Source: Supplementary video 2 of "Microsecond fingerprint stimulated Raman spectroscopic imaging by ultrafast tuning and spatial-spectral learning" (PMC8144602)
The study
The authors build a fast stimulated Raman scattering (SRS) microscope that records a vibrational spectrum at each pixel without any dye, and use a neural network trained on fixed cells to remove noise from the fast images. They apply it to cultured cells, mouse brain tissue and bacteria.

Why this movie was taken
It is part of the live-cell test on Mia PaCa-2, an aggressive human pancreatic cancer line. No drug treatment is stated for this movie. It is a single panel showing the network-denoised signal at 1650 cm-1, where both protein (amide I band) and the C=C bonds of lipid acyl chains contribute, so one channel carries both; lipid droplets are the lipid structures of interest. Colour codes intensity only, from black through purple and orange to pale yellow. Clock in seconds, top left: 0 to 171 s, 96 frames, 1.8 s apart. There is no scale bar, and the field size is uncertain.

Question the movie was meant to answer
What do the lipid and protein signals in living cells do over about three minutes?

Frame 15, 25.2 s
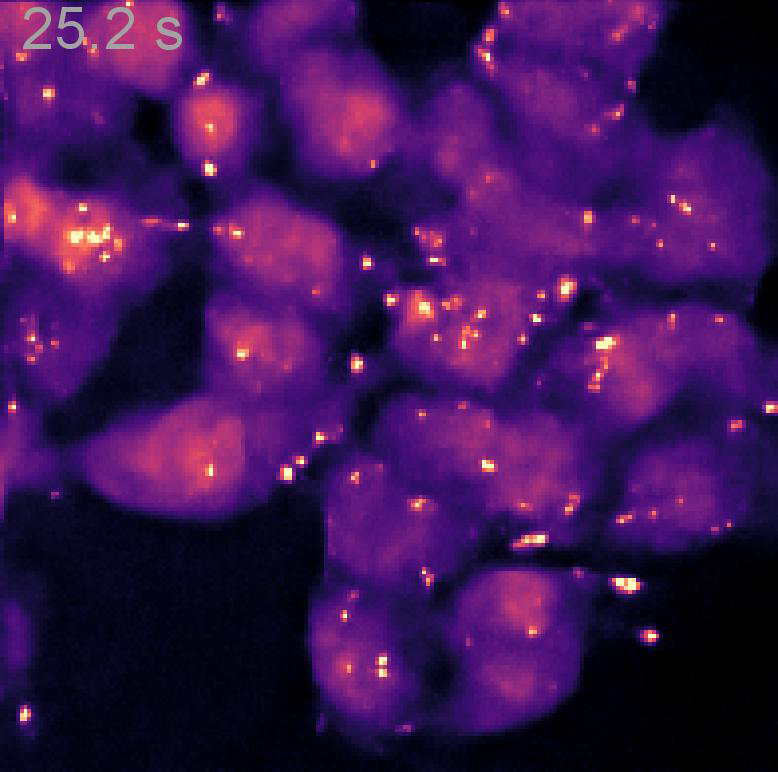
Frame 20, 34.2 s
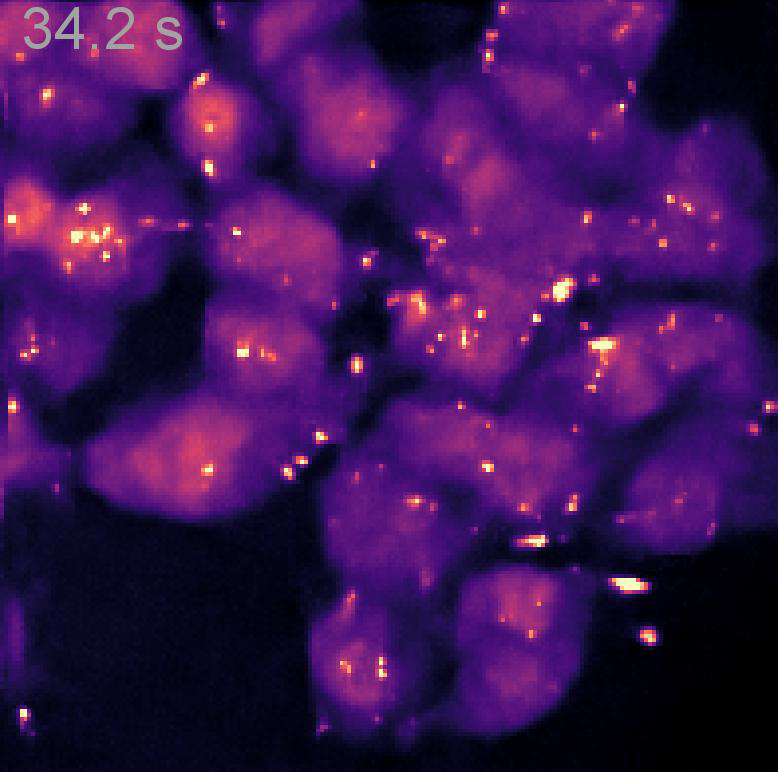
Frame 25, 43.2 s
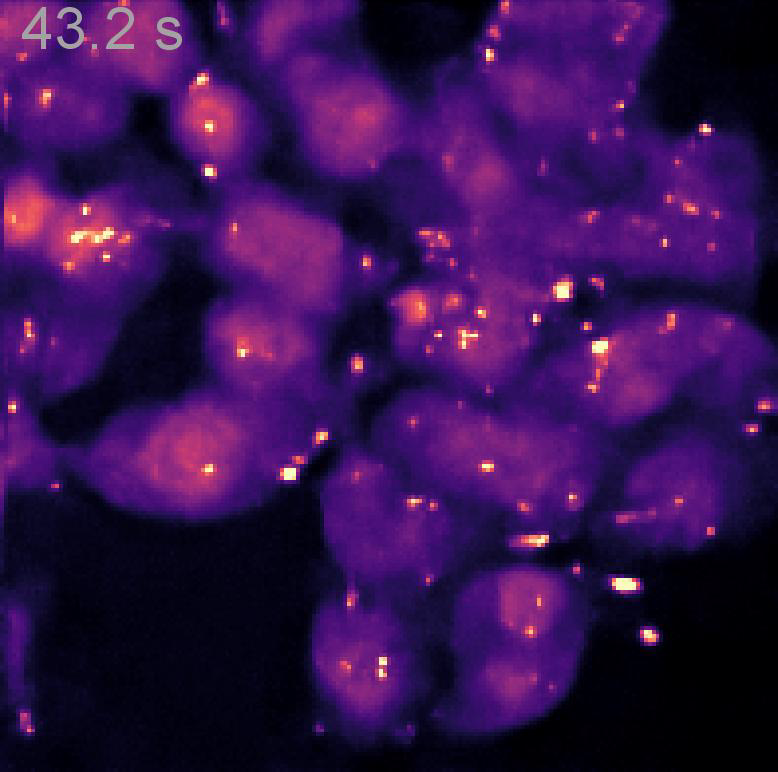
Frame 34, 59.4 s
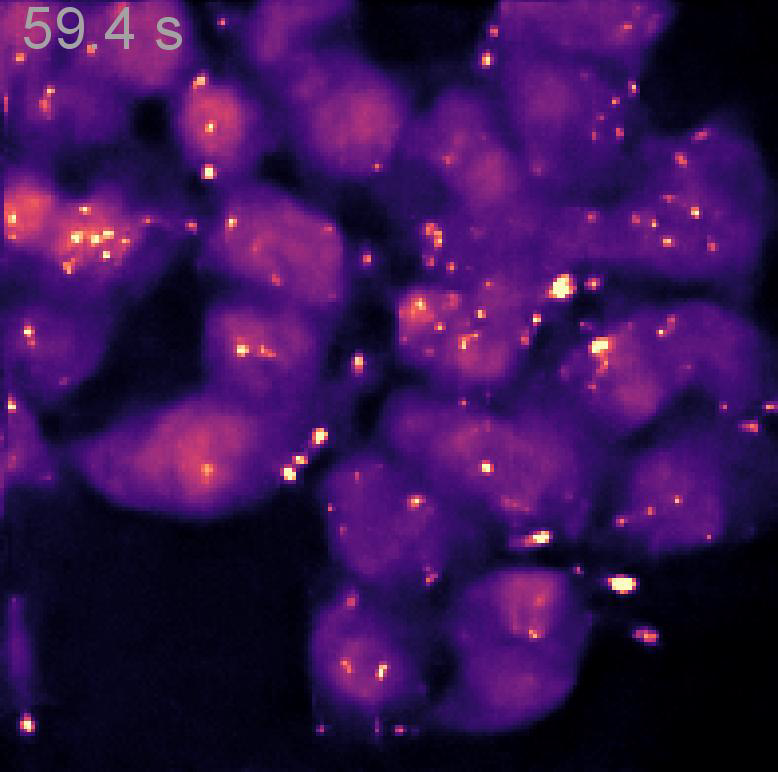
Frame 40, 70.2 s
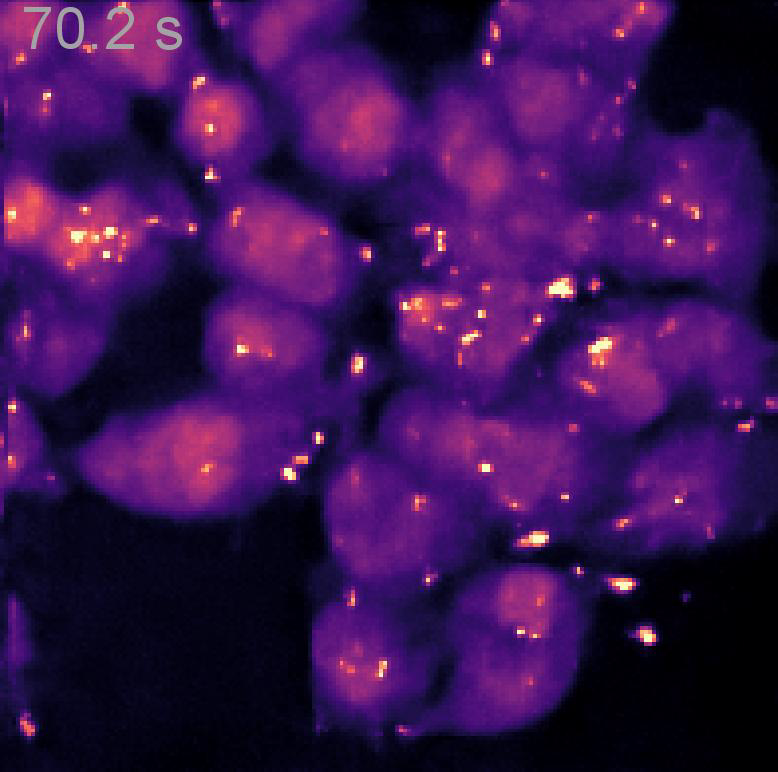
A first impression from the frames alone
One marginal droplet shuttles both ways along one path with rests at similar places. Seen: the spot runs one way (about 18-32 s), parks, fades, reappears back along the margin by about 93 s, and runs forward again (about 112-122 s), ending close to its starting place and then resting. Interior droplets of the same cell do not share these runs. Inference: bidirectional runs with pauses fit opposing microtubule motors. Another bright spot further along the same margin does not obviously travel with it, which speaks mildly against the whole margin sliding. The return leg is not continuously visible, so two droplets remain possible.

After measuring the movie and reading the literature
A fat droplet moves out, back and out
In living pancreatic cancer cells, one lipid spot between two neighbouring cells moves right, goes back left past its start, and moves right again within two minutes while its surroundings stay nearly still; this looks like ordinary lipid-droplet traffic, what drives it is untested, and the spot may be two droplets.

What cannot be tested comes first: no movie here carries a microtubule label, drug or z-stack, so nothing shows what moves this spot. Everything below concerns 1 spot in 1 acquisition.

In the seam between the crescent-shaped cell and the cell below it at the right of the field, a lipid spot does what the first reader described. It rests, moves right during 18-34 s, parks, fades, reappears well to the left at 92 s, and moves right again during about 110-122 s before settling. The raw movie shows the same trace, so the network did not invent it, and both lipid maps show it. These movies share one acquisition and are not replicates.

The return is better supported than stated. The spot creeps left from 191 to 189 px before fading, is still moving left when it reappears, and weak raw peaks step from 189 to 184 to 182 px through the dim frames, above noise. It overshoots its start by about 5 px, then rests within about 1 px of it: one coincidence among four rests, weak evidence for docking places.

The seam does not carry it sideways. Texture of both cells and the junction shifts by less than 1 px while the spot covers 12.5 px, and the other marginal spot moves 3 px in x, weakly against it. Both spots do end 2-3 px higher, so slow shared drift in y remains possible, and the edge measure was too noisy to use.

Evidence against a simple motor story: the overall range does not exceed a sign-flipped null (p = 0.12), and the move that does (p = 0.004) crosses the dim gap. 'One droplet' is not shown: signal sits at two places about 3.5 px apart in frames 18-19, though two-lobe fits win clearly in only 6 of 42 raw frames, and not in those two. Scale is 200 nm per pixel in Methods but about 0.46 um by the Fig. 2h bar, so the slow runs are roughly 0.08-0.18 um/s.

The paper calls the droplets highly dynamic and offers this movie as illustration; the passages read give no trajectory, reversal or speed, and Fig. 2h stops just above this spot. Bidirectional travel of droplets on microtubules is stated as known (PMC4446796, abstract), and SRS tracking with nocodazole shows microtubule-sensitive directed runs (PMC13400741). The motion is real, active transport is plausible at about 55%, the carrier is untested, and the biology is already known.

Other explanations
1. Two droplets or a shape-changing pair, so part of a 'run' is one lobe fading as another brightens (40-50%; compatible with active transport). FOR: in raw frames 18-19 signal sits at x 188 and 191-192 together; two lobes preferred by more than 6 BIC units in 6 of 42 raw frames listed and 7 of 47 network frames (one of the raw ones, frame 85, is probably a fit to a distant faint spot); network signal drops from about 3300 to 2080 in frames 18-20. AGAINST: most frames do not prefer two lobes, and raw frames 18 and 19 themselves do not (-6.9 and 1.6).
2. Two unrelated droplets, one leaving focus and one entering (20%). FOR: 3 dim frames. AGAINST: leftward motion on both sides of the gap; weak raw peaks at 189, 184, 182.
3. Margin sliding or ruffling (10%). FOR: possible shared slow rise in y. AGAINST: texture under 0.75 px, neighbour x correlation -0.40. A faint ruffle is not excluded.
4. Passive confined diffusion (15%). FOR: range p = 0.12. AGAINST: one monotonic run, steep MSD.
5. Network or codec artefact (under 2%). AGAINST: present in raw.
6. Actin or ER pulling instead of microtubules (20-25%): untested.
Rivals 1 and 6 overlap the best explanation, so figures do not sum to 100%.

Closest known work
Nearest opened: PMC13400741 (passages read): label-free 3D SRS tracking of lipid droplets, mainly HeLa; directed runs of several micrometres, Brownian and confined classes; directed fraction falls with nocodazole. Same modality and kind of motion; differs in cell line, 3D, counts and in having the microtubule test. It is later than the source. Left as new here: one example in Mia PaCa-2 with a visible return, no new mechanism.
PMC10582609 (passages read): starved HeLa droplets alternate confinement with fast straight runs along microtubules; differs by dye and starvation.
PMC4446796 (abstract only): droplets 'known to move bidirectionally along' microtubules; differs by starvation/AMPK setting.
PMC2582182 and PMC6335402 (abstracts only): motor-driven droplet transport, dynein regulation.
PMC10662051 (abstract only): dynein plus kinesin on vesicles gives runs, pauses and reversals.
PMC9368945 (abstract only): ARP2/3 and MYH9 affect droplet motility in HeLa; fits the actin rival.

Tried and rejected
First looked at the upper-right cell: its marginal spot does not follow the stated times, so the seam spot was taken. Unconstrained tracking jumped to a second spot at y about 101 across the gap; its values after the gap were discarded and a constrained track used. The constrained track takes the brightest peak in a window, so it cannot itself prove identity. Field survey: 366 overlapping 48-frame tracks, extent median 3.2, 90th percentile 8.1, 95th 9.8 px; top tracks not checked for linking errors and durations differ, so no rarity or frequency is claimed. Cell-edge half-maximum measure too noisy. A check returned a picture only.

